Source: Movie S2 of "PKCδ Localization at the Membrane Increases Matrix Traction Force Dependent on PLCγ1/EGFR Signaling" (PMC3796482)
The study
The authors ask how the location of the kinase PKCδ inside a fibroblast affects force, movement and shape. They use NR6-WT cells, a mouse 3T3-derived fibroblast line carrying full-length EGF receptor, stably expressing either PKCδ-CaaX, which has a K-ras farnesylation tail that targets it to the membrane, or PKCδ-SaaX, a non-targeted control.

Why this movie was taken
It shows the PKCδ-CaaX cells; a companion movie shows the SaaX control. Cells were given 5 nM EGF and 5 nM insulin, the insulin being meant to increase farnesylation and so membrane targeting. In the matching experiment endogenous PKCδ was knocked down by siRNA. Single greyscale fluorescence view; the channel is not stated, but the vector also makes GFP as a separate protein, so the signal is probably GFP filling the cells rather than PKCδ itself. 20X objective, 0.35 µm per pixel, one frame every 15 min for 5 h (21 frames). No clock or scale bar is visible.

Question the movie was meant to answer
What happens to the shape of cells with membrane-targeted PKCδ over five hours in EGF plus insulin?

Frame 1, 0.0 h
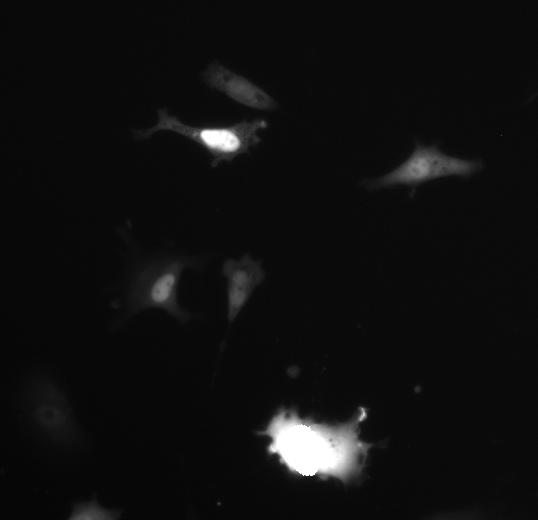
These fibroblasts crawl by coupling actin-driven protrusion at the front to myosin II contraction that pulls in the body and tail against adhesions. In earlier work on NR6 cells, EGF receptor signalling activates PLCγ and PKCδ, and myosin light chain activation lies downstream of PKCδ (PMC1839898). The CaaX tail should hold the kinase at the membrane by its lipid anchor, so the experiment asks whether that location alone changes how force is balanced against adhesion, and therefore cell shape. More contraction could speed tail release, or it could shorten and round cells whose adhesions give way; if the tail stays stuck, the cell would stretch instead.

At the start the cells are sparse, spread and mostly polarised, each free to take its own shape. One is a compact spindle, another is drawn out between two arms, and the central cell has a broad ruffled front and a very thin trailing tail, as if its rear is still attached while the body has moved on. Its neighbour is spread thin with concave edges, which suggests tension between anchored corners. Signal fills cytoplasm and nuclei, sparing dark spots that are probably nucleoli, as expected for free GFP, so it reports cell shape rather than where PKCδ sits. Expression varies widely, and the brightest cell is saturated.

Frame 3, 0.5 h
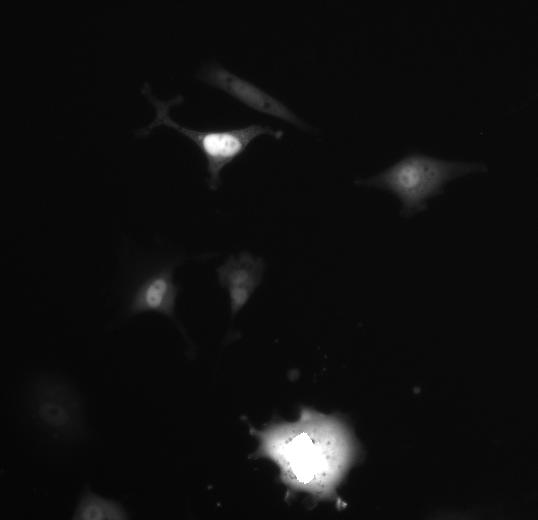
The cells are remodelling fast without travelling far: most keep their footholds while the edges between them protrude or pull in. The two-armed cell shows this best. Its ruffled side collapses into a thin arm, a third process grows from its underside, and its far arm narrows to a stalk with several splayed tips. Concave margins between these points suggest that contractile tension is drawing in edges that adhesions do not hold, while actin still drives growth at the tips.

The spindle cell lengthens and narrows, and the thin-spread neighbour of the central cell draws out a corner into a long process. The central cell widens its front, but its thin tail has not let go and now carries a small side protrusion.

The response is not uniform. The far-side cell bulges out a new lobe, and the brightest cell flattens as its ruffles shift around the margin. EGF-driven protrusion alone could explain much of this; the movie cannot yet assign it to membrane PKCδ.

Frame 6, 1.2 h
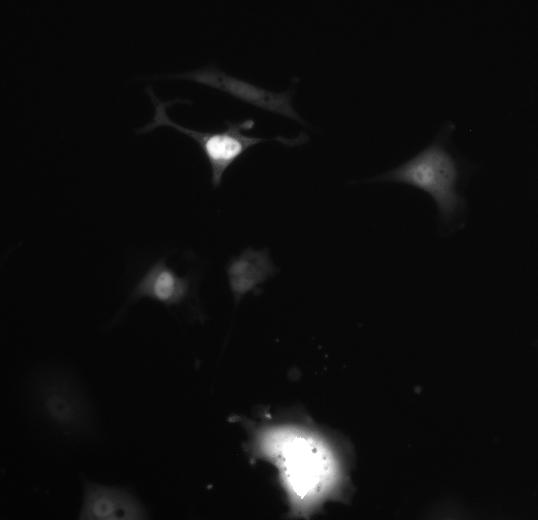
The cells are now turning local protrusion into polarity, but their rears mostly stay anchored. The far-side cell shows this best: the arm on its leading side is absorbed as a broad front spreads there, the nucleus shifts forward, and the opposite arm thins into a tail. The brightest cell also becomes asymmetric, spreading a thin lamella on one flank while its other flank pulls in.

The central cell reabsorbs its small tail protrusion and its body advances by more than half a nuclear width, yet a very fine tail still runs back to the same foot. Tension is apparently thinning this tail without detaching it.

Its neighbour gives up an upper arm that had reached the central cell's front, and spreads a thin ruffled sheet on that side. Its long process is still continuous at 1.0 h, but at 1.2 h only the tip shows. The link has either snapped or become too thin to see, and this frame cannot tell which.

Branching continues too: the spindle cell grows a fine end process and a side branch, and the two-armed cell puts out a new bright-tipped protrusion. Contraction is reshaping these cells more readily than it releases their tails.

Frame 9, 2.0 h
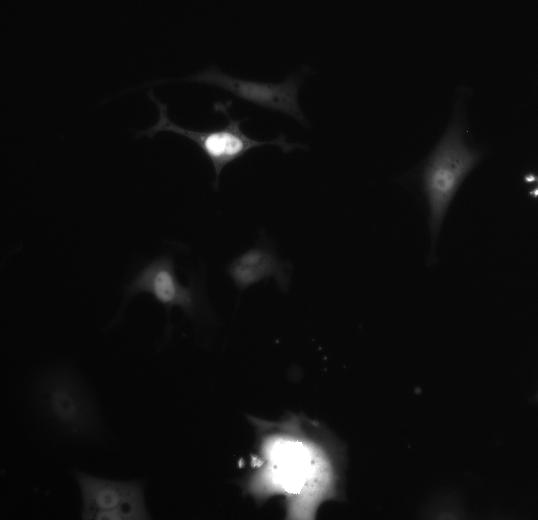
Rear release now succeeds in one cell, and the cell both advances and changes axis. The far-side cell loses its trailing arm over about half an hour: its rear edge retracts by more than two nuclear widths and its nucleus moves most of one nuclear width away from the lost tail. Meanwhile its broad front resolves into two opposed arms, making a spindle roughly across the line of travel. Probably the rear adhesions gave way while the two corners of the front held, so contraction drew in the edges between them.

Other cells stay tethered. The spindle cell keeps a long, fine tail while its opposite end fans into two corners. The central cell puts out new lobes, yet its thread persists. The two-armed cell's underside wedge thins to a filament as its upper branch splays farther out. The brightest cell stretches a concave edge between points while its flank protrudes and retracts rapidly, leaving bright fragments or ruffles beside it.

The neighbour's fine process proves to be still connected: a faint continuous thread reaches its tip at 1.5 h, then thread and tip fade by 2.0 h as a sheet spreads down that side. This favours retraction, though a late break cannot be excluded.

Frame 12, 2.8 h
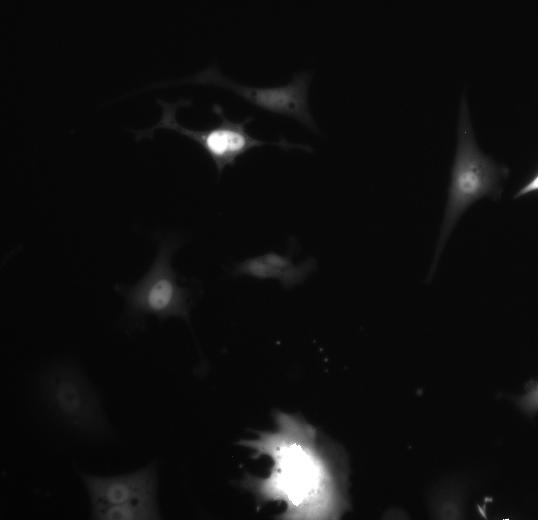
Contraction is now clearing extra attachments, leaving several cells with fewer and longer tethers. The neighbour of the central cell pulls in two of its rear processes and pushes out a broad ruffled process on the opposite side, while its thin side sheet narrows into one fine tether ending in a small spread foot. Probably adhesions at that foot hold while the membrane between them is drawn in. The central cell's thread disappears by 2.5 h, but a small patch stays where it had been attached, so the thread probably tore and left its foot behind. The cell then elongates across the old tail axis with ruffles at one end.

The far-side cell keeps moving away from its lost tail: its nucleus advances by most of a nuclear width behind a new ruffled front. Both side arms lengthen, one pushing its tip outward until 2.5 h, when that tip stops. A process of a very bright cell has entered from beyond the field and now points at this front, with no visible contact.

The spindle cell's body advances too, still tethered. The two-armed cell shortens its underside process but hardly moves. The brightest cell's concave flank becomes spiky, probably retraction fibres mixed with new protrusions.

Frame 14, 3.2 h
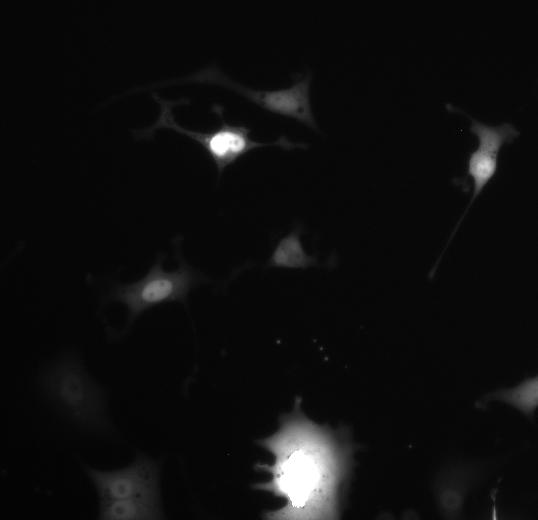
Contraction now outpaces spreading in the far-side cell, but its tail still does not let go. The cell withdraws its ruffled flank and its body gathers into a compact, brighter mass. Its footprint falls by about a third in half an hour while its total signal changes by only about 2%, so it thickens rather than makes more GFP. The rear arm collapses into a fine thread while its tip stays almost fixed, so adhesion at the tip is apparently resisting the pull. The opposite arm now carries a forked leading end.

The trigger is not shown. The flank came closest to the bright cell's process at 2.8 h, and that process also withdraws from view by 3.2 h. A contact response is therefore possible, since colliding fibroblasts are known to collapse their protrusions (PMC2927909), although no contact is visible here.

The neighbour switches axis too: its broad upper process narrows, side processes extend, and its nucleus turns with the body. Its faint tether bows, perhaps carrying less tension. The central cell's body shortens and shifts away from a faint thread that reaches the neighbour's edge, either a drawn-out rear or a new process.

The brightest cell reduces its deep concavity to short spikes and extends a knobbed process. The two-armed and spindle cells barely change shape, so these contractions are not synchronised.

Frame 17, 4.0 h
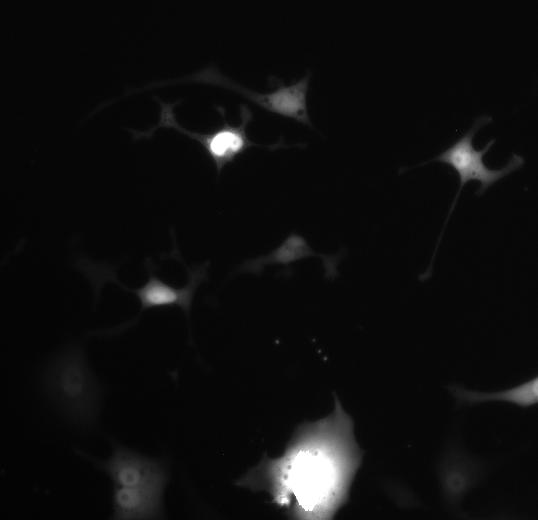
Membrane protrusion resumes in the cells that had contracted, but it is soon carved into narrow arms, probably by contraction, so they become multipolar rather than migratory. The far-side cell first ruffles along its body and thins the neck to its forked end. It then reels that end in as a bright bulb while new arms grow around the body, leaving a star shape. Its nucleus moves back by almost a nuclear width, undoing part of its advance. Its rear tip barely moves, so the old adhesion still holds against these changing pulls.

The neighbour compacts around its nucleus as its sheets hollow into thin, branched arms, and one arm now reaches the edge of the adjacent faint cell. Its tether forks toward a new side foot, while the old foot shows only as an isolated patch. A very thin link to that patch may remain.

The central cell broadens its thread into an arm opposite a forked process, so the thread can serve as a protrusion rather than only a trailing rear. The brightest cell replaces its spikes with a broad flank process and draws its thin lamella toward a tapered tip. The two-armed cell adds a second short upper branch. The spindle cell hardly changes outline but its whole-cell signal rises by about a fifth, so it is probably accumulating GFP, not just thickening.

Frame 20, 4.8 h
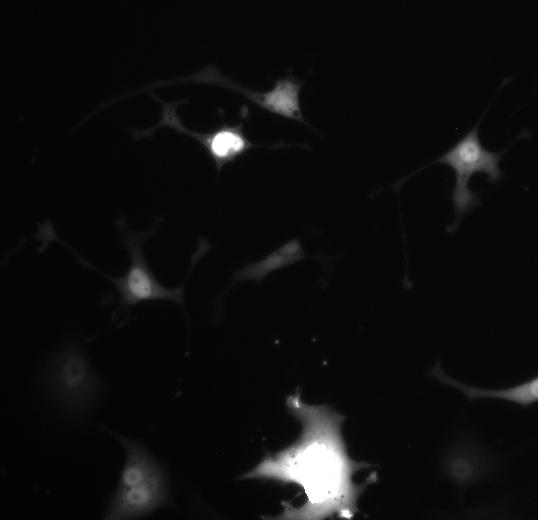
Spreading and contraction now alternate between frames only 15 minutes apart, and adhesion still appears to decide the shape: these cells neither round up nor crawl far, but stay drawn out on arms. The far-side cell spreads a sheet beside its body, then narrows it into a broad new process. Its old tail does not break; the root slides off the body and out along a lengthening side arm, leaving a Y-junction. Probably the taut tether merges with that arm while its tip stays attached, though the tip creeps sideways by over half a nuclear width.

The neighbour re-spreads: its nucleus rotates and dims as the body probably flattens, and it sends a long process out to a splayed tip. Its tether still reaches the old foot at 4.2 and 4.5 h, but at 4.8 h it ends in a bead with a clear gap beyond, so it has probably ruptured. The arm touching the faint cell thins and separates from the body, leaving a fragment at that cell's edge.

The central cell thins its forked process and streams toward the opposite arm, becoming bipolar, so "multipolar" does not fit every cell. The brightest cell sharpens its lamella to a peak, then blunts it into a corner with a bright ruffled tip. The two-armed cell barely moves and keeps its short upper branches. SaaX control cells in the companion movie also carry long thin arms, so this shape alone cannot be assigned to membrane PKCδ.

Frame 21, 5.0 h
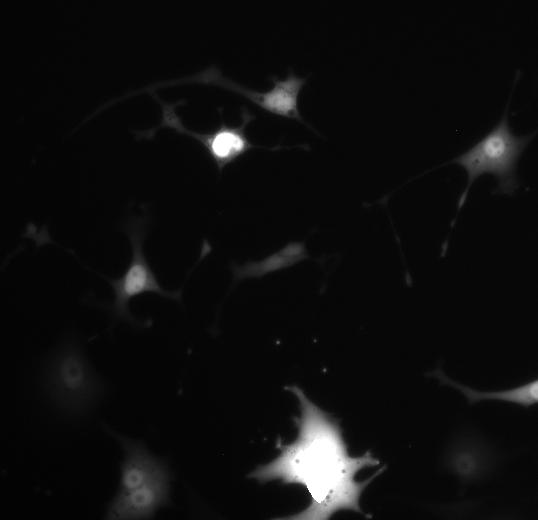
The far-side cell ends the movie by pulling its body away from adhesions that still do not let go. Its nucleus and cytoplasm advance as a thin sheet spreads on the leading side, while the broad new process empties into a beaded thread. That thread's tip ends farther out, so the process was stretched or extended rather than reeled in. The old tail's tip holds too. Beads on both threads are probably cytoplasm pinched into swellings as the processes thin.

The neighbour's splayed tip creeps outward on a fainter stalk, a hooked process grows from its underside, and its old tether fades to separate beads. The brightest cell draws its ruffled corner into a smooth taper and carves its opposite flank into pointed arms. The two-armed cell keeps its short branches, and one of its splayed tips now reaches the spindle cell's tail. The spindle cell keeps its shape, but its whole-cell signal is now about twice that at the start, so it has probably accumulated GFP.

After five hours, most bright cells are stretched on thin arms, consistent with contraction acting against persistent adhesions. Control SaaX cells also show long arms and beaded threads, so only a count across many cells could implicate membrane PKCδ.

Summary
These fibroblasts push out membrane by actin assembly and pull in edges and tails by myosin contraction, while adhesions decide what moves. At 0 h the bright cells ranged from a compact spindle to a two-armed cell and a fronted cell with a thin tail. By 0.5–1.2 h they were branching, and concave edges between anchored points suggested tension. Some rears then released: the far-side cell lost an arm by about 2.0 h and moved forward, and the central cell's thread vanished by 2.5 h, leaving a patch at its foot. Other anchors held. From 3.2 to 4.0 h the far-side cell and the central cell's neighbour compacted while keeping or regrowing thin arms. The neighbour's tether held until 4.5 h and had apparently broken at 4.8 h. By 5.0 h partial re-spreading had left the far-side cell on threads, the neighbour branched, the central cell bipolar, the brightest cell carved into arms and the spindle cell with a very long tail. Forces, adhesions and myosin were not imaged, so this mechanism is inferred from shape.

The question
Most bright cells become, or remain, stretched on long, thin arms, often with a compact body, and they keep remodelling. The far-side cell filled about 86% of its convex outline at 2.0 h but about half at 4.0 h; the neighbour went from 74% at the start to 50% at the end. They neither round up for good nor travel far: the farthest-moving nucleus of those followed, the far-side cell's, ends within about three nuclear widths of its start. The response is not uniform. The two-armed cell was already drawn out at the start, the central cell ends fairly simple, and the faint cells keep broad bodies. The movie does not show that membrane PKCδ is the cause, because every cell received EGF and insulin and PKCδ location is not visible. The SaaX companion does not settle it by eye: its cells also carry long thin arms, many from the start, although one rounds up and another reels in a very long arm. Blind scoring of both movies across many cells is needed. A stuck, stretched cell that travels little would fit earlier NR6 work in which speed peaked at intermediate myosin light chain activity (PMC1839898).

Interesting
First, the spindle cell's whole-cell signal doubles, mostly after 2.0 h, while the central cell's does not rise. It is probably accumulating GFP, yet it mainly keeps its shape on one long tail. If GFP tracks PKCδ-CaaX level, this argues against a simple link between dose and arm number. The faint cell nearest the neighbour stays broad for five hours, which would fit such a link, but it is dim and possibly defocused. Confidence is moderate for the rise and low for its meaning. Test by plotting shape against measured PKCδ-CaaX per cell over time.

Second, the far-side cell's threads are beaded at 5.0 h. A long SaaX arm also beads before it is reeled in, so beading does not need membrane-targeted PKCδ. It could be tension-driven pearling, as known for stretched membrane tubes, or cytoplasm trapped after cytoskeletal loss. I am confident of the beads, not the cause. Test with actin and tubulin reporters, adding blebbistatin or cutting threads by laser.

Third, several cells contain round spots outside the nucleus that exclude GFP, clear in the brightest cell at 1.2 and 5.0 h. EGF can drive macropinocytosis in other cells (PMC9012786), but one spot in the spindle cell persists for over two hours, which may fit a lipid droplet or stable vacuole better than a fresh macropinosome. Confidence in their identity is low. Test with fluorescent dextran and a lipid dye, with and without EGF.

